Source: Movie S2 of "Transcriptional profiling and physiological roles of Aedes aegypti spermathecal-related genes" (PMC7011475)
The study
Female Aedes aegypti mosquitoes store sperm in three spermathecae (one large, two smaller), each with a rounded reservoir, a duct and gland cells. The authors compare gene expression in spermathecae of virgin and inseminated females, then inject double-stranded RNA (dsRNA) to knock down eight selected genes and check survival, eggs and stored sperm.

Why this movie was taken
It is a negative control for the knockdowns. The female was injected with dsRNA against EGFP and mated; the caption places the recording one day after mating. Spermathecae were freshly dissected in PBS, put under a coverslip and viewed on a light microscope at room temperature. There is no fluorescent marker; colours are those of the unstained tissue. Single view, but the magnification differs between the first and last frames. No clock or scale bar; the frame interval is not stated. The paper gives reservoir lumen diameters of about 100 or 75 µm.

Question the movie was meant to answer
Is there any movement of sperm inside the intact reservoirs of a control female, and what does it look like?

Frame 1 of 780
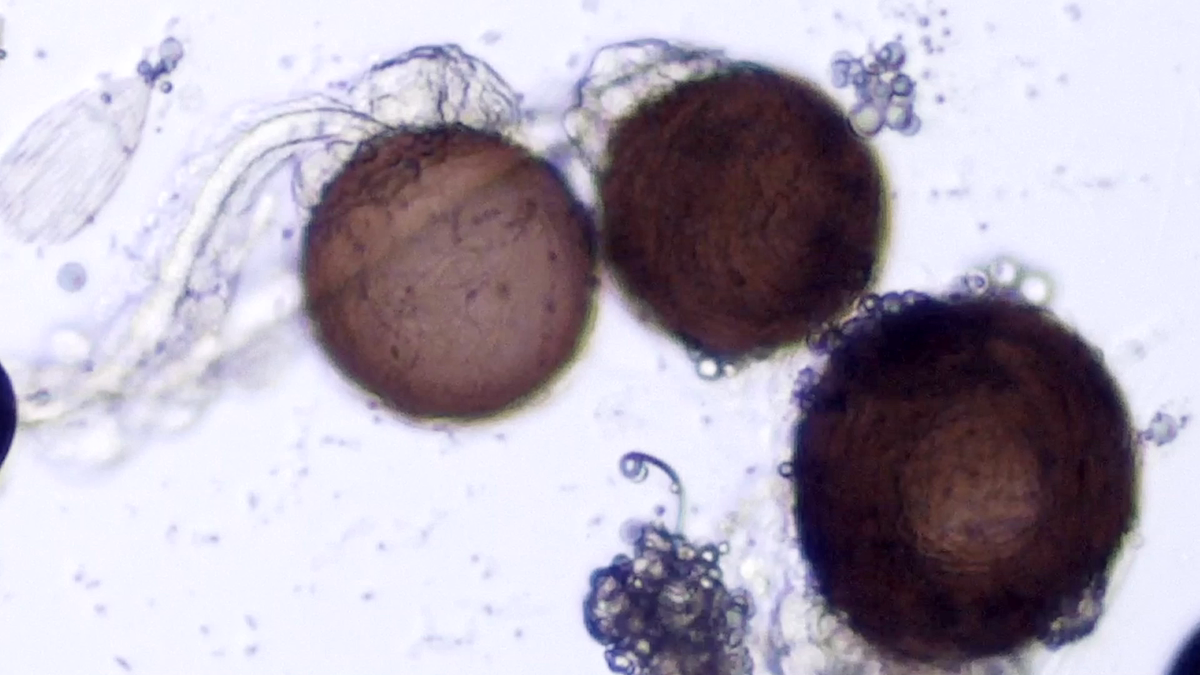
The three spermathecae are the female mosquito's sperm stores, and here they are out of the body but whole. Each is a hard, pigmented cuticular capsule. A duct carries sperm in after mating and lets them out to fertilise eggs, while gland cells beside the duct opening secrete into the lumen and, from work in this and other insects, probably help keep sperm alive. The pale, folded tissue capping the two smaller reservoirs is probably this gland and duct-associated epithelium, with ducts trailing away from the outermost one.

EGFP dsRNA has no natural target in the mosquito, so this female should show how stored sperm behave when RNAi is triggered without silencing any spermathecal gene.

One day after mating, storage looks unequal. The large reservoir and its small neighbour are dark, with fine curved striations following the wall, as expected if long, thread-like sperm lie packed side by side and bend around the sphere. The large one has a paler centre, perhaps where sperm are sparser. The other small reservoir transmits more light and lacks these arcs, so it probably holds few or no sperm; in this species a single mating often fills only two of the three. A still frame cannot show whether the sperm are moving.

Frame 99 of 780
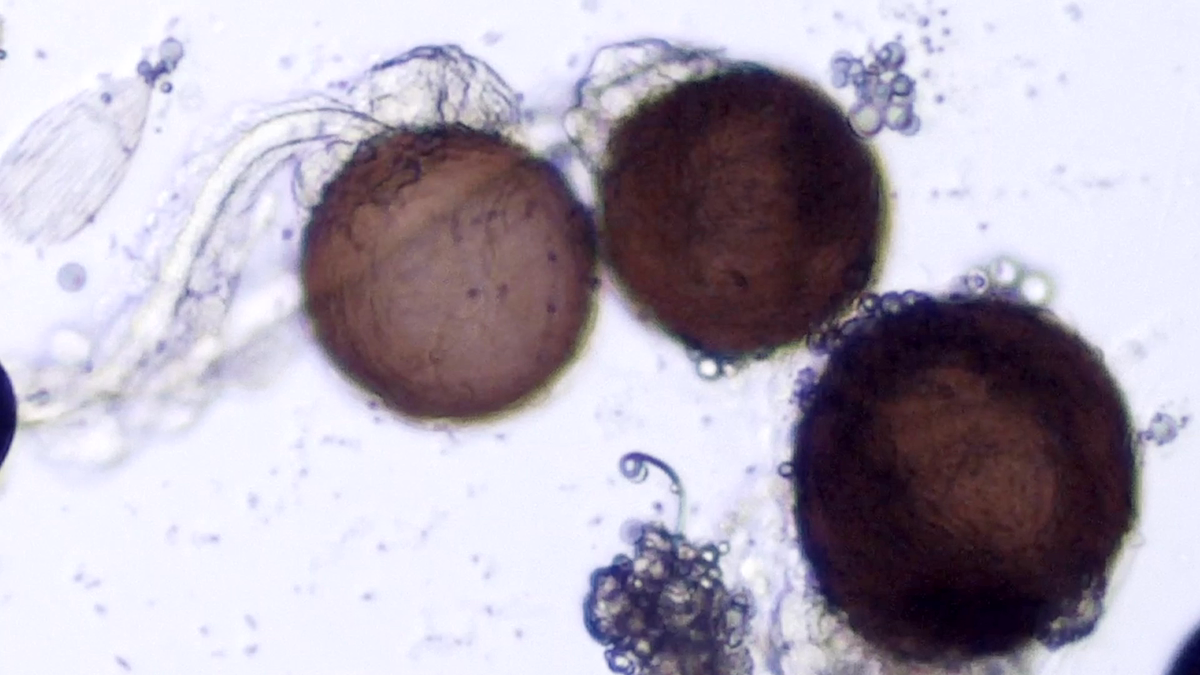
The stored sperm are alive, and in all three reservoirs they circulate. In the lighter small reservoir, faint threads and knots sweep clockwise, as viewed, through nearly a full turn, so it does hold sperm, but few. Dark dots that stay put there are probably marks on the wall. In the filled small reservoir, fine striations and dense zones also travel clockwise at first, about a third as fast. The concentric arcs then give way to flatter, nearly parallel striations, the common clockwise flow is lost, and a pale band runs across the mass with a dense zone along one side.

The large reservoir turns the other way. Its striations and dense patches creep counter-clockwise, by roughly an eighth of a turn, while the paler centre broadens and a dark band gathers along the wall opposite the smaller spermathecae. So that centre is not a fixed sperm-poor core, as my first note might suggest, but part of a mass that keeps rearranging.

The capsules keep their outline, and neighbours turn in opposite senses, which rules out drift or rotation of the preparation. The likely motor is flagellar beating. Sperm of this species are about 250 µm long [PMC6898104], several times the lumen diameter, so they must bend along the curved wall, and crowding would align them with their neighbours.

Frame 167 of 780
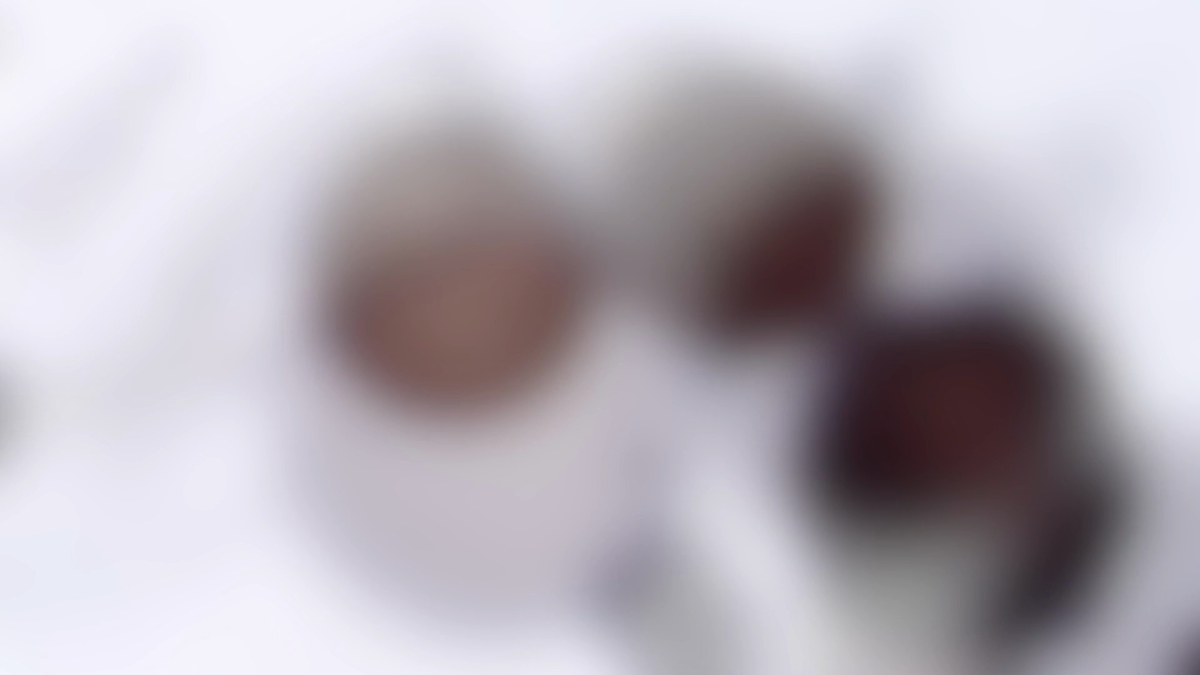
The sperm mass in the filled small reservoir has reorganised again, from a band back into a whorl, and clockwise flow, as viewed, returns with it. The dense zone along one side thins as a second one forms opposite it, leaving a paler core between two flanks. The flanks then close into a broken ring, and the mass ends as concentric arcs. The capsule rim and attached droplets stay sharp and still meanwhile, so refocusing does not explain this.

The sperm probably form a coiled, circulating bundle whose axis tips within the sphere: seen face-on it shows rings that turn, and from the side a band with no net turning. Bundles could instead split and merge; a projection through the capsule cannot fully separate these.

The large reservoir keeps its dense wall zone and pale centre while its fine texture still creeps counter-clockwise, more slowly than before. In the lighter reservoir, the few threads and knots continue clockwise for more than another half turn, so their circulation is sustained.

The final blur is a transition between shots, with a second view overlapping the first, so it does not mean the reservoirs collapsed or emptied.

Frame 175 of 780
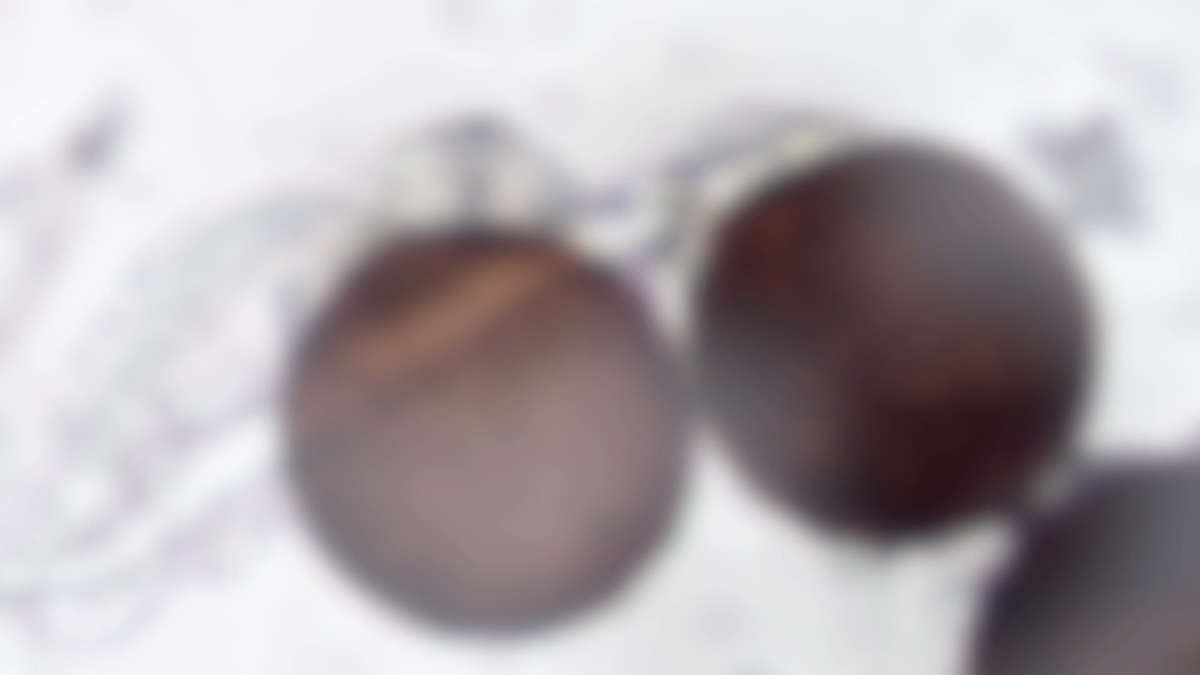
No sperm event can be read from this interval, because the movie dissolves into a closer view and the old image is still superimposed on the new one. The patches of unequal density inside the capsules therefore can't be taken as sperm redistributing, and the elapsed time across the cut is unknown.

The arrangement suggests these are the same organs: the lightly filled small spermatheca beside its darker partner, with the large one partly out of view. The two smaller capsules are intact and nearly equal in diameter. The pale tissue on the lighter one now resolves into a small cap with a dark line running to the capsule, probably the duct or its neck, which fits the gland and duct tissue I proposed earlier.

A bright oblique band sharpens near that end of the lighter capsule. It may be a gap between aligned sperm or a feature of the wall; if it shifts once the dissolve clears, this reservoir holds more sperm than I suggested.

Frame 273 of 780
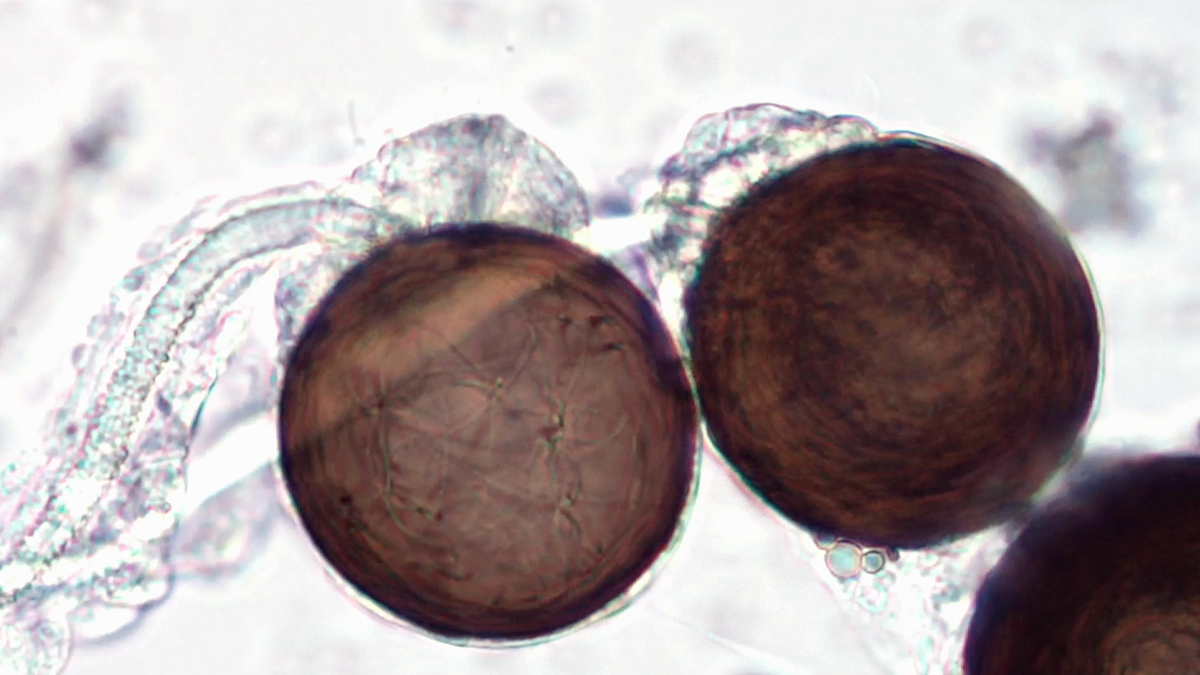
The few sperm in the lighter spermatheca can now be followed as separate threads, and they circulate together. They bend, cross and follow the wall in arcs, and the dark knots where they converge are carried clockwise, as viewed. Once the view clears, one inner knot travels through a little over half a turn, from the side away from the gland cap, past the gland-facing side and on toward the crowded neighbour, while a tangle near the wall keeps pace. The mesh therefore turns almost as a unit. The knots may be tangles or sharp bends, and beating flagella probably drive the whole.

In the crowded neighbour, mottled texture becomes nearly parallel arcs and finally concentric rings around a paler core, the same band-to-whorl change seen earlier. The mass first flows clockwise, loses that common direction as the arcs flatten, then regains it. Sparse sperm make a loose, tangled mesh and dense sperm an aligned, flowing mass, which supports crowding as the cause of alignment.

The oblique band never moves and lines up with bright gaps outside the capsule, so it is probably outside the lumen, not a gap between sperm. The cap looks like a fan of gland cells, while the duct is probably the lined tube beside it, where no sperm traffic is visible.

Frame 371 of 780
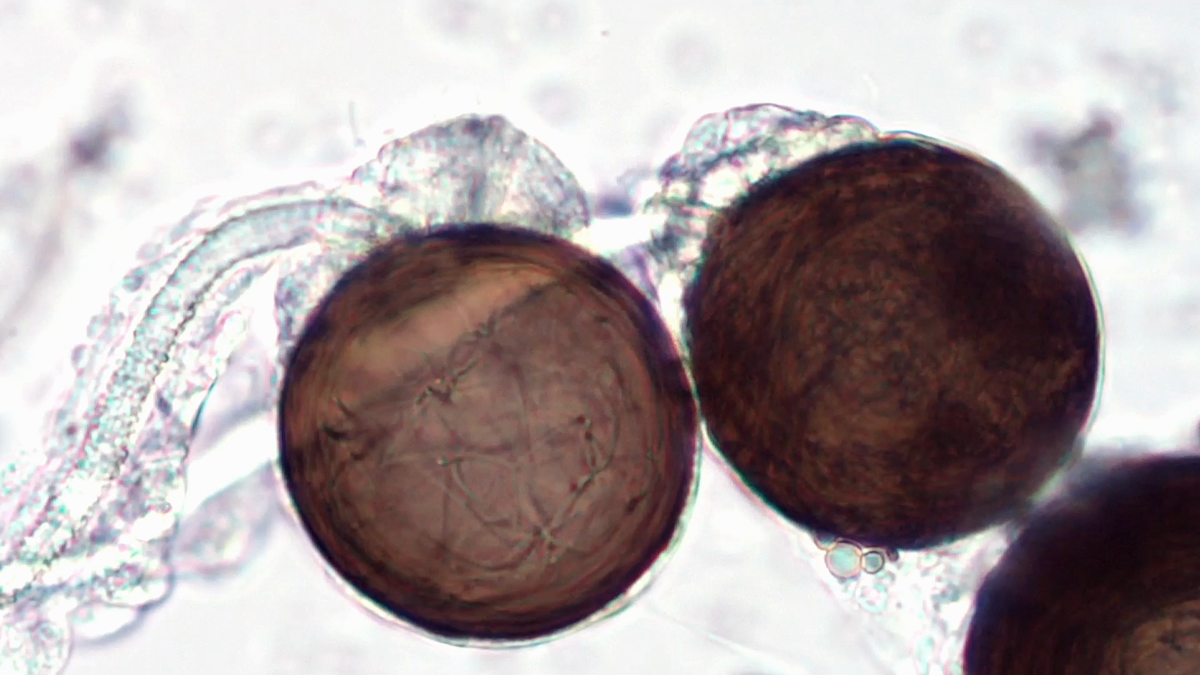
The few sperm in the lighter spermatheca keep circulating together. One inner knot can be followed clockwise, as viewed, through just over half a turn, and another nearer the wall keeps a similar angular pace. The loose mesh turns as a unit while its threads bend and re-cross. Probably, beating flagella follow the curved wall and tangling pulls the sperm around together; the capsule itself stays still.

In the crowded neighbour, concentric rings first tighten around the pale core, and the fine striations stream clockwise round it, at a bit less than half the pace of the sparse sperm. Dense zones build at the wall and are carried in the same sense as the core turns granular. Sperm there may now run toward the viewer, showing ends and bends instead of lengths. A whorl that really turns fits a circulating coil seen nearly along its axis, though local buckling of bundles could also make the core granular. So sperm need not be densely packed to circulate, although crowding may align and perhaps slow them.

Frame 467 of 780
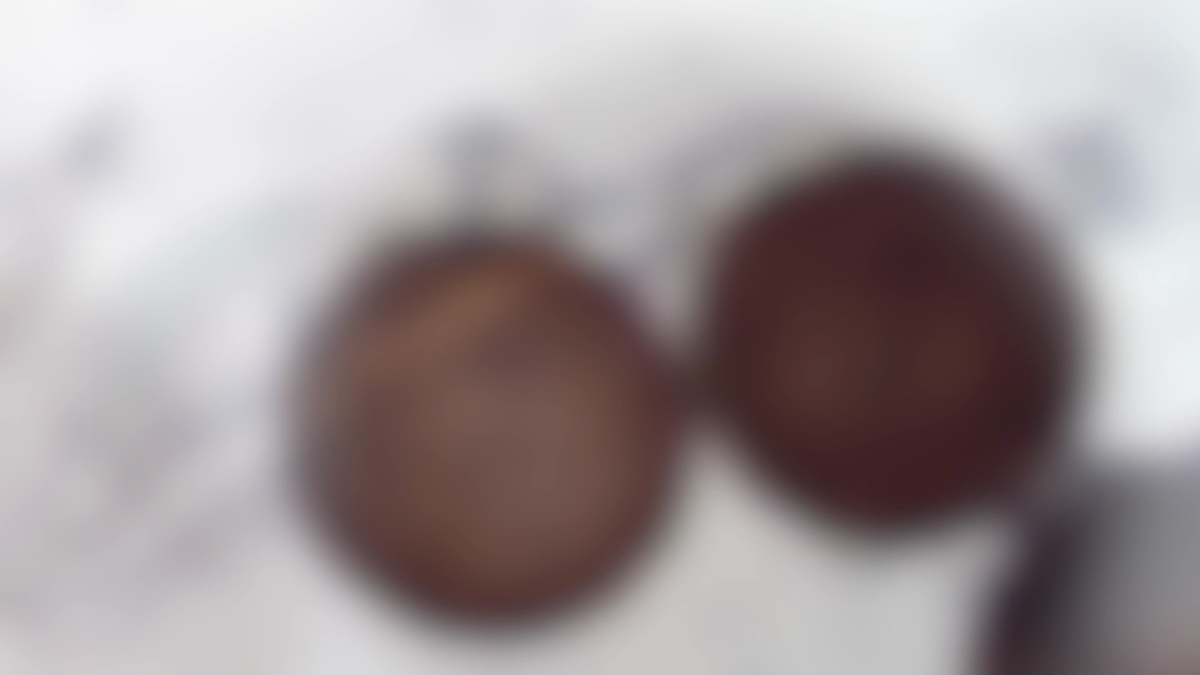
The sparse sperm in the lighter spermatheca keep circulating clockwise, as viewed, so the turning is sustained rather than a brief shuffle. One knot passes from the side nearest the oblique band, across the lumen's gland-facing side and round to the far side, a little over half a turn at roughly the earlier pace. Threads around it bend and re-cross, so flagella are probably still driving a loosely entangled mesh.

In the crowded neighbour, the granular core gives way to concentric rings, then to flatter arcs with a dense crescent at the wall, and finally to rings around a mottled core. The granular state is therefore reversible and does not signal sperm disintegrating or stopping. One dense patch slides clockwise along the side away from the gland cells, and the striations flow the same way until the arcs flatten. The common direction then disappears, and returns as the rings re-form, which fits a coil tipping side-on and back. The later crescent stays on much the same side even while striations are again flowing clockwise, so it is probably a standing region of overlap or tilt that sperm pass through, not a parcel of sperm carried round.

The final blur is another shot transition, not a loss of sperm or motion.

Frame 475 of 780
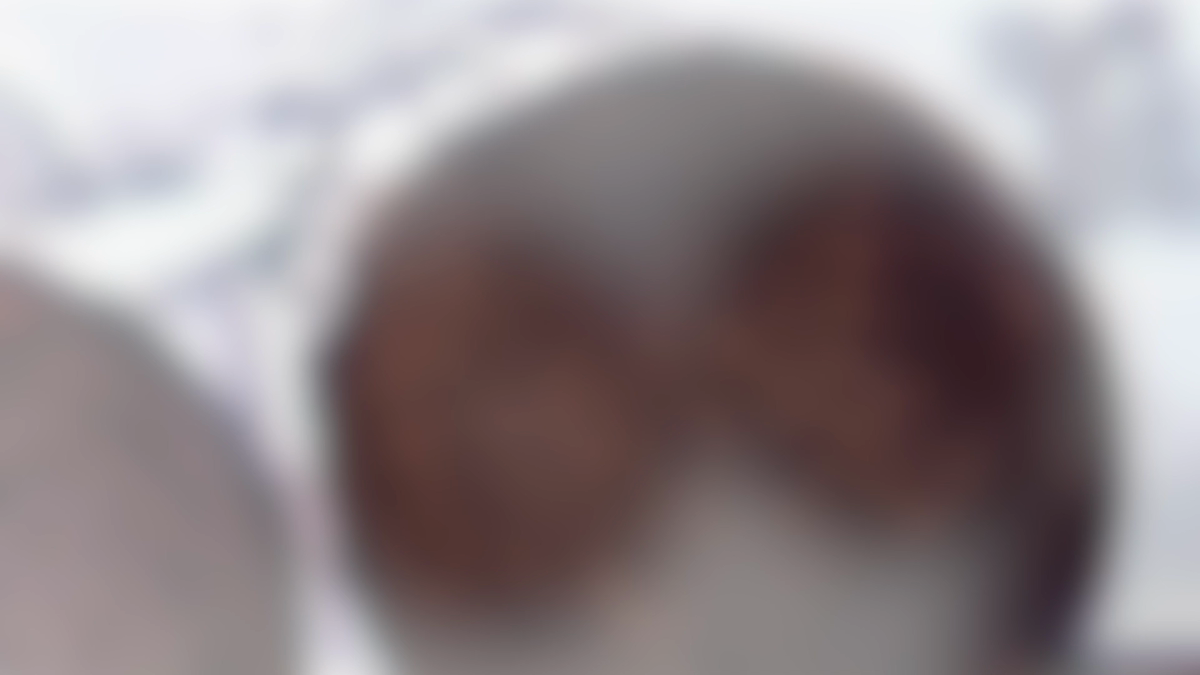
No change in the stored sperm can be read here, because the movie dissolves into a closer view while the two small spermathecae of the old shot are still showing through. The dark patch that seems to build along one side of the crowded spermatheca lies where the two images overlap, so it is not evidence of sperm gathering at the wall. Likewise, the capsules are not swelling or merging: one larger, rounded outline replaces them as they fade.

The incoming view contains one nearly whole reservoir beside the edge of a paler one. The pairing suggests the crowded small spermatheca next to its sparsely filled partner, at higher magnification, but the large reservoir beside a smaller one is also possible. Once the overlap clears, sperm texture should help decide: tightly aligned, whorling arcs would indicate a full store, and a loose, turning mesh a sparse one. The time elapsed across this cut is also unknown.

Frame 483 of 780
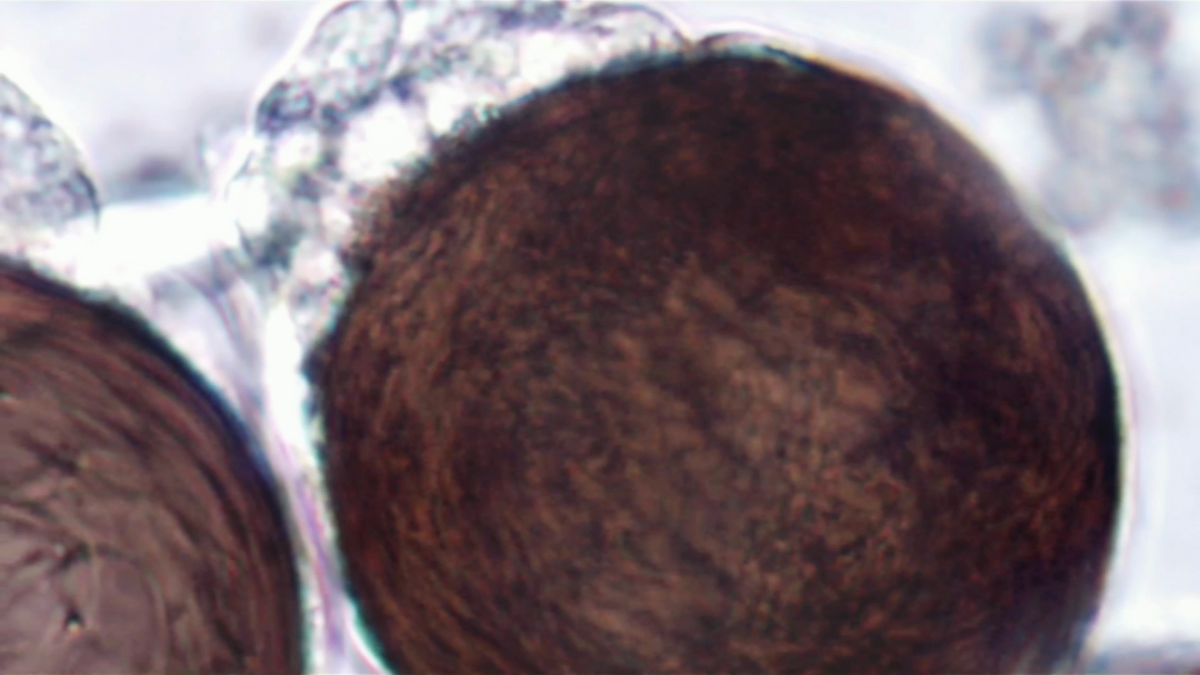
The crowded reservoir is packed with aligned sperm, and its neighbour holds a sparse mesh. Now that the earlier shot has faded, fine striations follow the wall of the nearly whole reservoir around a mottled core, while separate threads and small dark knots show in the paler one, with denser arcs along its rim. This settles the doubt in my last note: these are most likely the two small spermathecae.

The core's oblique parallel streaks break into a more granular texture as the view clears, consistent with sperm still moving, but the fading overlap makes this weak evidence and no rotation direction can be read.

The tissue beside the crowded capsule resolves into rounded lobes with bright, vesicle-like spaces, supporting its identity as gland cells. In mosquitoes, spermathecal gland cells deliver secretion to the lumen through fine cuticular ductules. The spaces may be secretory cavities, though vacuoles are possible, and the capsule's rough edge there may be where ductules enter. No secretion is visible.

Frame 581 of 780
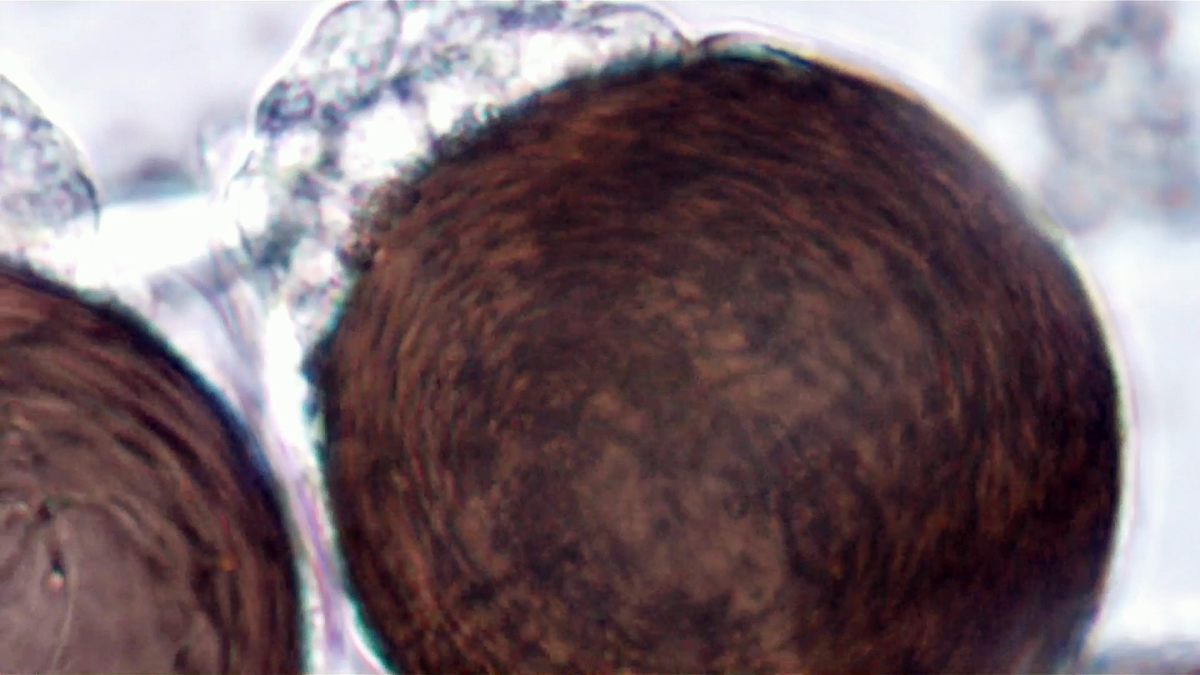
The crowded sperm mass keeps reorganising while it circulates clockwise, as viewed, turning from a lopsided, granular state into a whorl and then beginning to skew again. At this magnification the granular core shows fine dots and short curls, which supports my reading that sperm there are bent or seen partly end-on. Aligned arcs then wrap a mottled core, which shifts away from the sparse neighbour before the rings become lopsided.

The dense zone moves from beside the gland-capped end to the far wall. Later, another builds on the flank facing the neighbour and slides on along the gland-facing wall, while a separate zone darkens on the far side. Fine striations over most of the mass stream in the same sense throughout, so clockwise carriage is now well supported, although some dense zones may still be local overlaps.

In the sparse reservoir, knots and bending threads sweep clockwise along the stretch of wall in view, faster than the crowded sperm, though too little is visible to follow a full turn. Capsules and gland lobes stay still, so wall contraction is an unlikely driver; beating flagella remain the probable motor.

